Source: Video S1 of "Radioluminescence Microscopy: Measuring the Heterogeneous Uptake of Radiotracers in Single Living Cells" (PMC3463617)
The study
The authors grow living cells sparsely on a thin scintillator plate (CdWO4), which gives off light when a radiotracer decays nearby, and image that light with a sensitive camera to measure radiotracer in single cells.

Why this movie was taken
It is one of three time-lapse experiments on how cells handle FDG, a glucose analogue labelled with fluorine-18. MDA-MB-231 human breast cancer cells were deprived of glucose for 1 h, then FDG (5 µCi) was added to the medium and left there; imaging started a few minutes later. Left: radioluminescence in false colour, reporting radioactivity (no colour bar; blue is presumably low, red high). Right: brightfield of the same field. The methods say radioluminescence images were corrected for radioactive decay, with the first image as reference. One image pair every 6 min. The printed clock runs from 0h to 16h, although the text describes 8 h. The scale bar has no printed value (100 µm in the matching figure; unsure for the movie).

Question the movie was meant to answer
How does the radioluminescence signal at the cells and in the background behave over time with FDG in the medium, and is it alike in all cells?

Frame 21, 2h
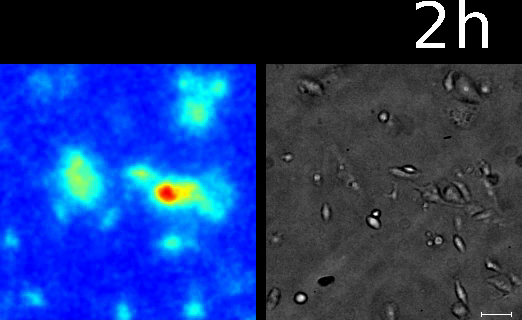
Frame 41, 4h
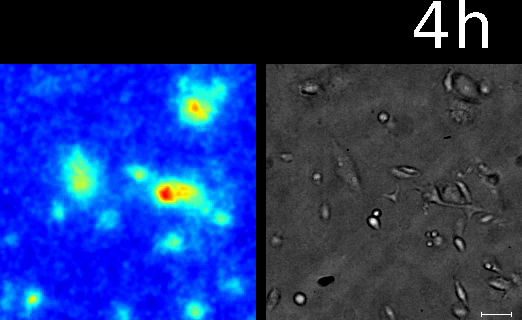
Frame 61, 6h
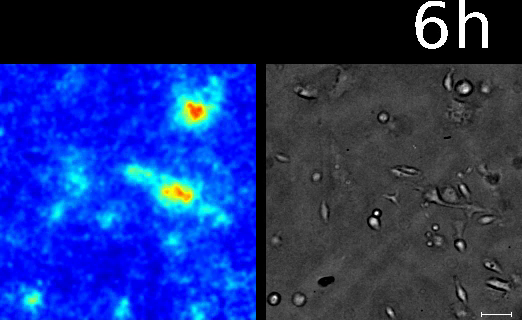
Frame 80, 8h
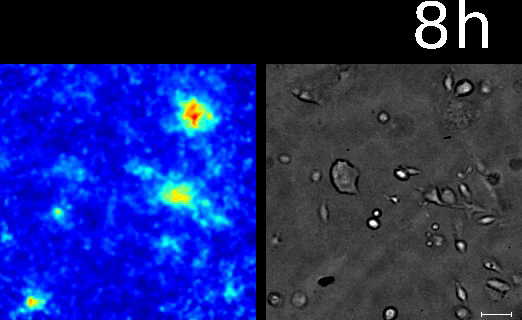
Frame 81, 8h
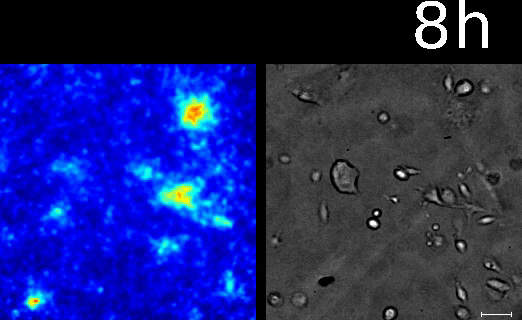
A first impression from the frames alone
Neighbouring cells follow different FDG time courses: early peak and loss, or accumulation for many hours. Seen: the spread cell beside the cluster peaks near frames 28-32 and then eases. The flattened cell falls from about frame 37. The granular cell overtakes them and stays strongest to about frame 100. One decay correction and one medium serve all cells, so a global error cannot make some rise while others fall. Inference: cells differ in the balance of phosphorylation and loss, not only in uptake rate, so an image at one time would rank them differently from an image at another. The granular cell may have unusually low phosphatase activity, or may move label into a slower metabolic pool.

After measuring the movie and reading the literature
Neighbouring cancer cells keep or lose labelled sugar
In one dish of cancer cells, the spot that took up a radioactive glucose analogue fastest lost about a third of its signal within hours, while 2 of 11 measured spots kept gaining or holding theirs, so early and late images pick out different brightest cells.

FDG enters through glucose transporters, is phosphorylated and so trapped, and can leave if it is never phosphorylated or is dephosphorylated. The finding says neighbours in one dish follow different courses.

First, what went against the stronger reading. I had argued that cells must differ in how fast they lose trapped label. A two-tissue model with the same, almost zero, dephosphorylation for every cell, and different entry, exit and phosphorylation, fits equally well (1.23 against 1.31). A supply curve fitted without the two retaining cells failed to predict them. The glucose-competition movie has no late-accumulating cell among 12 regions. Viability, enzymes and metabolites cannot be seen.

The observation itself holds. Over empty-region scatter of about 0.01, the spread cell peaks at 0.66 at frames 25-30 and falls to 0.41 by 61-66; the flattened cell goes from 0.39 to 0.18; the granular cell climbs from 0.39 to 0.53 and holds to frame 100. The brightest point is in the cluster to frame 50 and on the granular cell from 60. By frames 61-70, 2 of 11 regions keep at least 0.96 of their peak and 9 of 11 keep 0.07-0.88, a continuum; early brightness does not predict it. One shared shape is rejected (11.0 with a 5% error floor). Limits: the granular cell plateaus after frame 45, rank change is partial, and the cluster maximum moves 12 pixels.

With fixed conditions label should rise to a plateau, so falls need a dwindling supply or changing cells. The authors suggest unlabelled 2DG. The likeliest account is a falling effective supply acting on cells with different balances of phosphorylation and loss. That is the reader's general inference; the phosphatase and slow-pool proposals are untested and not required. Leak contributes plausibly in the flattened cell, which blisters at frames 77-78, although its loss began at frames 31-36. The granular cell stays spread until about frame 142. The lower-left retainer is round and may not be healthy.

The paper's text says all cells showed the same course, yet Figure 3A shows the swap between 2 h and 8 h, Figure 4B plots, by position, the spread cell, and Figure 4C-D and 4F show varying constants. Population studies show FDG loss without glucose-6-phosphatase and line-to-line efflux differences. What is left is modest: naming and counting a time-dependent ranking in one movie. Raw counts, tracked cells, measured medium activity and viability staining would settle the cause.

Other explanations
1. Same dephosphorylation, different phosphorylation and exit (k3, k2). For: fits equally well (1.23). Against: fitted k2 is mostly 0.5-2.5 per h, slower than the paper's about 3 per h or more in Fig 4C, though like its fast washout rate in Fig 4F; the lower-left fit is extreme (k2 33). About 35%, within the main explanation.
2. Failing cells leak. For: the flattened cell loses texture from f54 and blisters at f77-78; bottom and spindle ROIs lose label around rounding at f70-74. Against: flattened-cell loss begins at f31-36; the spread cell shows no such event by f70. Untested: no viability dye. 15% as main cause, 35% as contributor in the flattened cell.
3. Spreading, motion, lift-off. For: upper-left cell spreads, but over a wide disc it still falls by about half (not to zero), so its low 0.07 partly reflects dilution; cluster maximum moves. Against: flattened cell falls to zero over a wide disc. Lift-off in z untested. 10%.
4. Neighbour spill: cells above the granular cell fall while it rises. 3%.
5. Decay correction, scaling, noise: common to all cells in a frame. 2%.
6. Slower metabolic pool or low phosphatase in the granular cell: untested; compatible but not required. 15% each at most.

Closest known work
Nearest: PMC3463617 (source, opened): same data, published cell-to-cell variation in K1, k2, k3 and washout rates, and an unremarked swap in Fig 3A. Left as new: naming the swap, its count (2 of 11 retain at least 0.96 of peak by f61-70), and showing that the text's single course does not hold.
PMC5819797 (opened at passages): radioluminescence k1-k4 for three cell types; compares types, and the passages read show no rank change among neighbours.
PMC8467898 (opened at passages): efflux and later FDG metabolism differ between cancer lines; populations.
PMC3065808 (opened at passages): MCF-7 release FDG label without glucose-6-phosphatase; populations.
PMC7062696 (opened at passages): single HeLa uptake follows dry mass and cell cycle; one time point.
Not opened (search only): PMC4666280, PMC7340323, PMC10585399, PMC11245458. Six searches found no single-cell rank-crossing report.

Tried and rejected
Rejected: one curve shape (11.0 with floor); a single shared loss rate in the one-pool model (6.27); scaling, drift, repeats, clipping; ROI and background choice; spreading as the sole cause in the flattened cell.
Dropped from my first version: the claim that cells must differ in loss of trapped FDG. The shared-k4 two-tissue model fits equally well and the held-out prediction fails. Also corrected: chi2 of 79 (no floor) must not be set against 1.26 (5% floor).
No relation found between uptake and loss constants (rho 0.33, p 0.33) or early level and retention (rho 0.0); n=11 is too few to prove independence.

